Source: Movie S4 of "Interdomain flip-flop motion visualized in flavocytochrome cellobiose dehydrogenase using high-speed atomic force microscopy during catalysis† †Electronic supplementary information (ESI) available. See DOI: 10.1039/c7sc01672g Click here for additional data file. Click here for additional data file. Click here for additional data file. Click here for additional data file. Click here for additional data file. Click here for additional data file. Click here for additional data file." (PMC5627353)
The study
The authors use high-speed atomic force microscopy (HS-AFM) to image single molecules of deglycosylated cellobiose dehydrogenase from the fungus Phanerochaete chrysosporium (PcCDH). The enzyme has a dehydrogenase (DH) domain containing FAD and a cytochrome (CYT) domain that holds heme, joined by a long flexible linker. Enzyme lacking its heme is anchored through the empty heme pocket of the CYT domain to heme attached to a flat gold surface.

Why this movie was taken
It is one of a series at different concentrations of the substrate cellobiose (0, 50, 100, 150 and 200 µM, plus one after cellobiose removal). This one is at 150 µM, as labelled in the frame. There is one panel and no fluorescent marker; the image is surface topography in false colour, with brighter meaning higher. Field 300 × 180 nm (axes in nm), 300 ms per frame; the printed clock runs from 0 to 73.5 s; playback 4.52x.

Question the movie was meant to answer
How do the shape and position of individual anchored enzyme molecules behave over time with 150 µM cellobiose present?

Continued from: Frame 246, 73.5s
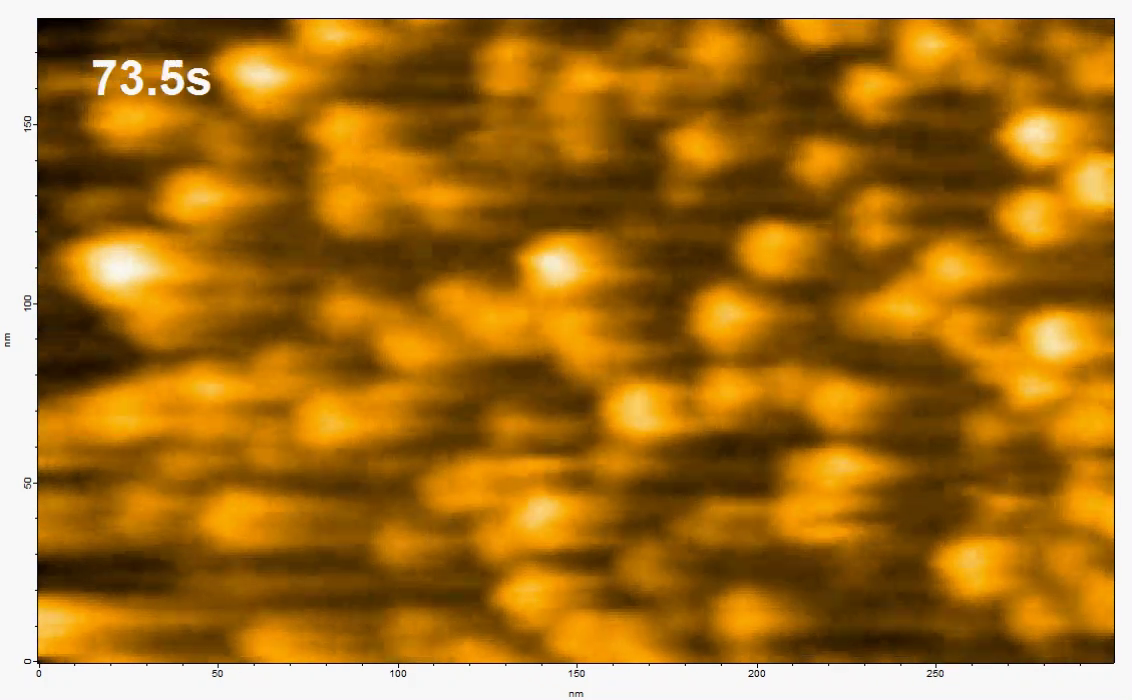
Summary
Cellobiose dehydrogenase oxidises cellobiose at FAD in its DH domain, then passes electrons singly to the CYT heme. That step requires the two domains to come close. X-ray scattering of related CDHs found closed, partly open and open forms together in solution (PMC4507011), and basidiomycete linkers are mostly 30–40 residues (PMC10278072), enough to let the domains separate by several nanometres. Here the CYT domain should be fixed through a surface heme, leaving the DH domain free to swing.

The tall molecules kept their sites from 0 to 73.5 s, sharing a drift that rose to about 4 nm and then reversed, so the anchorage is durable. Low material beside them kept rearranging. One gap patch changed almost every 300 ms (29.7–31.5 s). One low segment mostly stood clear of its left neighbour from 10 to 49 s (contact in 15% of frames), then lay against it in 83% of frames from 49.2 s, with upright excursions at 53.7–54.6, 67.8–68.1 and 73.5 s. A strand beneath the upper tall central molecule touched the lower one repeatedly, for up to 1.5 s until about 66 s and about 3 s at 66.9–69.9 s. Two lobes right of the lower centre joined and parted from the first seconds, then stayed joined from 62.7 s to the end. Longer tip tails after 52 s make late contacts look firmer. The changes were local and unsynchronised. DH swinging probably explains some, and weakly held enzymes others.

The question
At 150 µM cellobiose, the tall molecules stay in place (compare 0, 29.7, 41.7, 62.1 and 73.5 s), while low parts extend, withdraw and pivot reversibly, in 300 ms to a few seconds. The clearest evidence is the pivoting segment (53.4–55.8 s, 67.2–68.7 s and 73.2–73.5 s) and the gap patch (29.7–31.5 s). These support local mobility around lasting anchors, without net migration or a concerted response.

This movie alone cannot show that cellobiose matters, but the companion movies suggest that it does. Spots fluctuating well above the local background number 14–17 in each third of this movie and 10–18 at 200 µM, against none at 0 and 50 µM, at most one at 100 µM, and none after cellobiose was removed. Mobility thus rises between 100 and 150 µM and is absent after washing. Three limits remain: the 0 and 50 µM movies share one field, the 150 and 200 µM movies share another, and the 100 µM and washed samples show others; background noise is about twice as high at 150 and 200 µM; and there is one movie per dose. Nor does topography show which low parts are DH domains, because domains and loose neighbours look alike in a crowded field.

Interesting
1. The pivoting segment revisits a sideways and an upright position, switching within a frame or dwelling up to about 4 s. When it goes upright at 53.7 s, one lobe stays near its place while another appears above it, as a fixed CYT with a swinging DH would look. Its preference changes near 49 s, perhaps a new weak contact. Confidence: high for the revisits, moderate for tethering, low that it is a DH domain. Test: sparse anchoring, faster scanning, dwell-time analysis and linker-length mutants.

2. Mobility looks like a threshold rather than a gradual rise, and it disappears on washing. Substrate turnover might loosen the closed form, or the more mobile field might simply hold looser molecules. Confidence: high for the difference between movies, moderate that cellobiose causes it. Test: follow one field through every dose and a wash at fixed scan force, with an inactive DH mutant or a bound inhibitor as controls.

3. The same molecules, shifted by 37 nm, are still recognisable at the start of the 200 µM movie, so anchors outlast this recording, while their loose neighbours make recurring contacts. This could be crowding or weak association that might allow electron transfer between molecules. Confidence: high for persistence, moderate for contact, very low for function. Test: vary density and ionic strength, and measure transfer between DH-only and CYT-only variants.

